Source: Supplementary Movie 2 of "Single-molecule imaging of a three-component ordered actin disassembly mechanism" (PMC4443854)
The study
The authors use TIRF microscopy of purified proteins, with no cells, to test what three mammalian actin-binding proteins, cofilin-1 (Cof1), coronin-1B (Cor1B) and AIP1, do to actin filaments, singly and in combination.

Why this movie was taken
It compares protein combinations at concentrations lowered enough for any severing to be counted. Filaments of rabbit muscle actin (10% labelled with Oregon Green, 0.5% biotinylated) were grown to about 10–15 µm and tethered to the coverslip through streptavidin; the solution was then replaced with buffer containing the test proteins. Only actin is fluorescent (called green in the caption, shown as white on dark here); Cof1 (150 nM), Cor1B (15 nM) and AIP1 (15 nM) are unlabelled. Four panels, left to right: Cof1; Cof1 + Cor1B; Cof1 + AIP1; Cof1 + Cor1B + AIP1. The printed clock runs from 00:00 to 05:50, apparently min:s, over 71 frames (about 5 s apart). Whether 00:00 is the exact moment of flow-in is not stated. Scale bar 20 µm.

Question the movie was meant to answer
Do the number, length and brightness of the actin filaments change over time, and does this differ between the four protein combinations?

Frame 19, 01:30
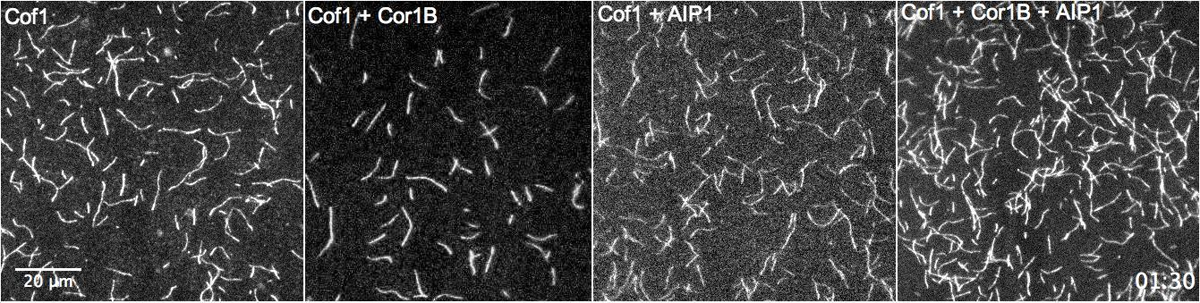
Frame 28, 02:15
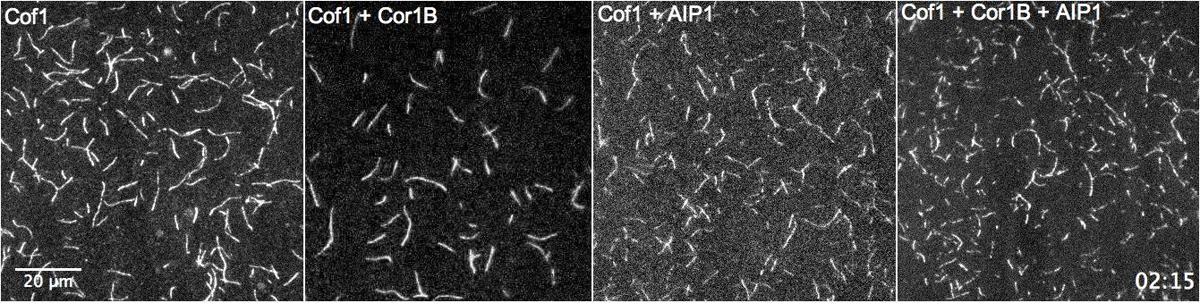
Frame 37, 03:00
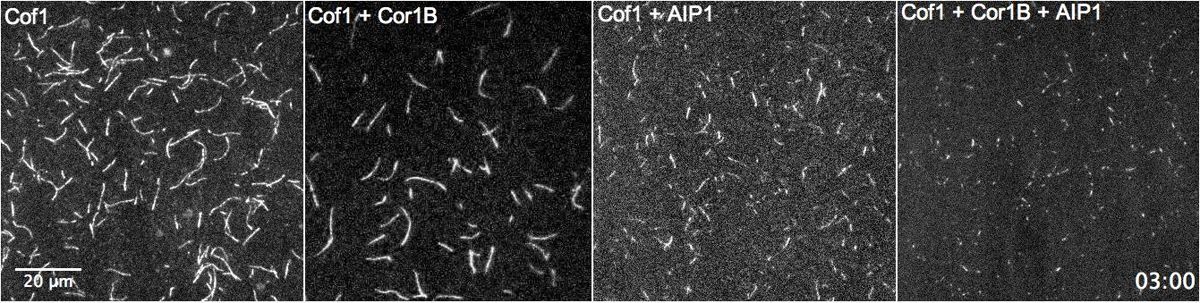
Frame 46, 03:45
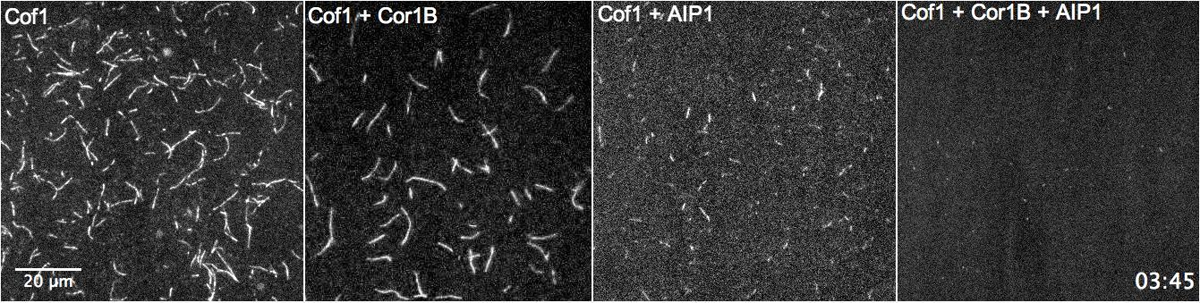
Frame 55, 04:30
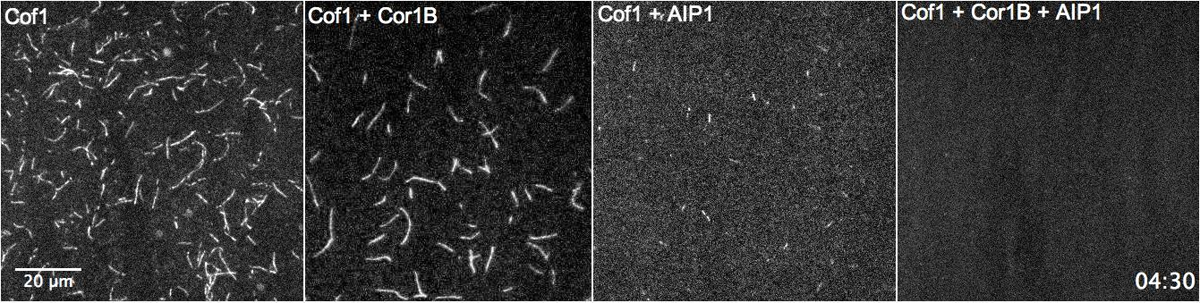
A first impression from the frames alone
The longest-lived actin remnants lie where filaments crossed or clustered. The central tangle shrinks to a rod and a dot that stay in place. The dot is still faintly visible at about 04:20, when the surrounding actin is essentially gone. The junction at upper left also becomes one of the brightest specks at 03:00–03:20. Crossings could protect actin by limiting the twist or bend released by cofilin, by hindering protein access, or by adding tethers. They could also simply start with more actin per spot and so stay detectable longer.

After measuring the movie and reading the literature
Actin crossings last longer mainly because they're brighter
When three proteins dismantle actin filaments, spots where filaments meet stay visible slightly longer than single stretches, but no longer than equally bright single stretches, so one movie gives no sign of strong protection at crossings.

Cofilin-1, coronin-1B and AIP1 together erase a field of tethered actin filaments. The first reader saw the last specks where filaments had crossed or clustered and suggested shelter at crossings.

First, what counts against that. Of the 12 brightest late remnants in the three-protein panel, 5 lie at a mapped junction and 4 lie well away; about half would be expected at junctions from filament length and brightness. The share at junctions drifts up to 13 of 20 at the end, but no frame is significant. The longest-lived central dot came not from a crossing but from the unbranched tail of the tangle.

Parts of the local description hold. The tangle does shrink to a rod and dot that stay put, without drift, and the upper-left Y-junction becomes the brightest remnant. The dot is barely above noise at 04:20.

Junctions do stay visible more often: 85/116 against 93/163 single sites at frame 30, 54/116 against 54/163 at frame 34. They also start brighter. Against equally bright single sites the differences are 0.04, 0.01, -0.08 and -0.04 at frames 30, 34, 38 and 42, all intervals including zero. An artificial 20 s delay would have been seen; a 10 s delay sits at the edge. So strong protection is excluded in this field, but weak protection is not.

Several measurements oppose my reading. Adding two random single traces predicts slightly more survival than junctions show, but adding two dim ones predicts less from frame 34 on. A pixel-level regression leaves one to two frames unexplained. In Supplementary Movie 1, 3 of 10 junctions remain at the end against 19% of single-filament pixels. Bright single sites may themselves be unresolved parallel overlaps.

Other panels offer no support for protection: Cof1 alone shows no advantage, and Cof1+AIP1 junctions disappear sooner (29/52 vs 98/126 at frame 36). That deficit weakens with later junction mapping, and sliding contacts could cause it.

The source text passages, Figures 1 and 2 and Supplementary Figures 1 and 2 do not compare crossings. The nearest paper opened shows fascin bundles resisting cofilin, and twist constraint speeding their breakage; a review notes both outcomes.

Conclusion: in one field, the longer visibility of junctions is mainly a detection effect of starting brightness. That is seen. That extra brightness means stacked filaments is inferred, and every mechanical cause is untested.

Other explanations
1. Crossings or overlaps modestly protect actin (twist or bend limits, access, tethers): about 0.12. For: raw difference, the dim-site sum result, regression residual, upward remnant trend. Against: matched null, random-sum prediction not exceeded, no advantage with Cof1 or Cof1+AIP1. No mechanism was tested.
2. Contacts are weaker points: about 0.12 in this panel. For: stationary matched junctions 0.12 vs 0.26 at f38; Cof1+AIP1 deficit. Against: near parity at f30-34, and block intervals in the three-protein panel include 0.
3. Uneven tethering, illumination or focus: a possible contributor, about 0.1, not exclusive of the above. For: uneven background. Against: density and position terms do not remove the raw effect.
4. Display effects: background falls 85 to 41 and about 1% of pixels saturate early. About 16% of mapped junctions have starting signal above 140, so brightness matching is compressed at the top; clipping would, if anything, favour finding protection.
5. Drift: none at 3-frame steps to f45.

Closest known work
PMC10949937 (opened): nearest. Fascin-linked two-filament bundles fragment about 9-fold slower than single filaments under cofilin, because cofilin clusters start more slowly; twist constraint speeds bundle fragmentation. Same: overlapped versus single filaments under cofilin in TIRF. Differs: a real crosslinker, parallel bundles, no coronin or AIP1. It cites Wioland et al. 2019b (not opened) for faster severing of twist-constrained filaments.
PMC10638096 (opened): review; torsion from crosslinkers can enhance cofilin severing, fascin results conflict, most coronin isoforms crosslink actin in vitro.
PMC4443854 (source, opened): no crossing comparison in the parts read.
Left as new: only a null for strong protection at casual crossings, in one field. Eight searches did not show such a comparison.

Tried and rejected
Drift, background and saturation. Pixel regression: positive residual, reported as evidence against, but pixels within a junction are correlated. Back-mapping of remnants. Three map times and delayed-trace control; its intervals did not resample single sites and were too narrow, so replaced by block intervals. Spur pruning and stationary junctions. Specks scored as lasting to f71 were mostly weak background or streak features, not used. Checks returned no output and were rerun. Correction from the first draft: remnants 9-23 px from a junction number 4 of 12, not 5, and the exclusion limit is about 20 s, not 10 s.

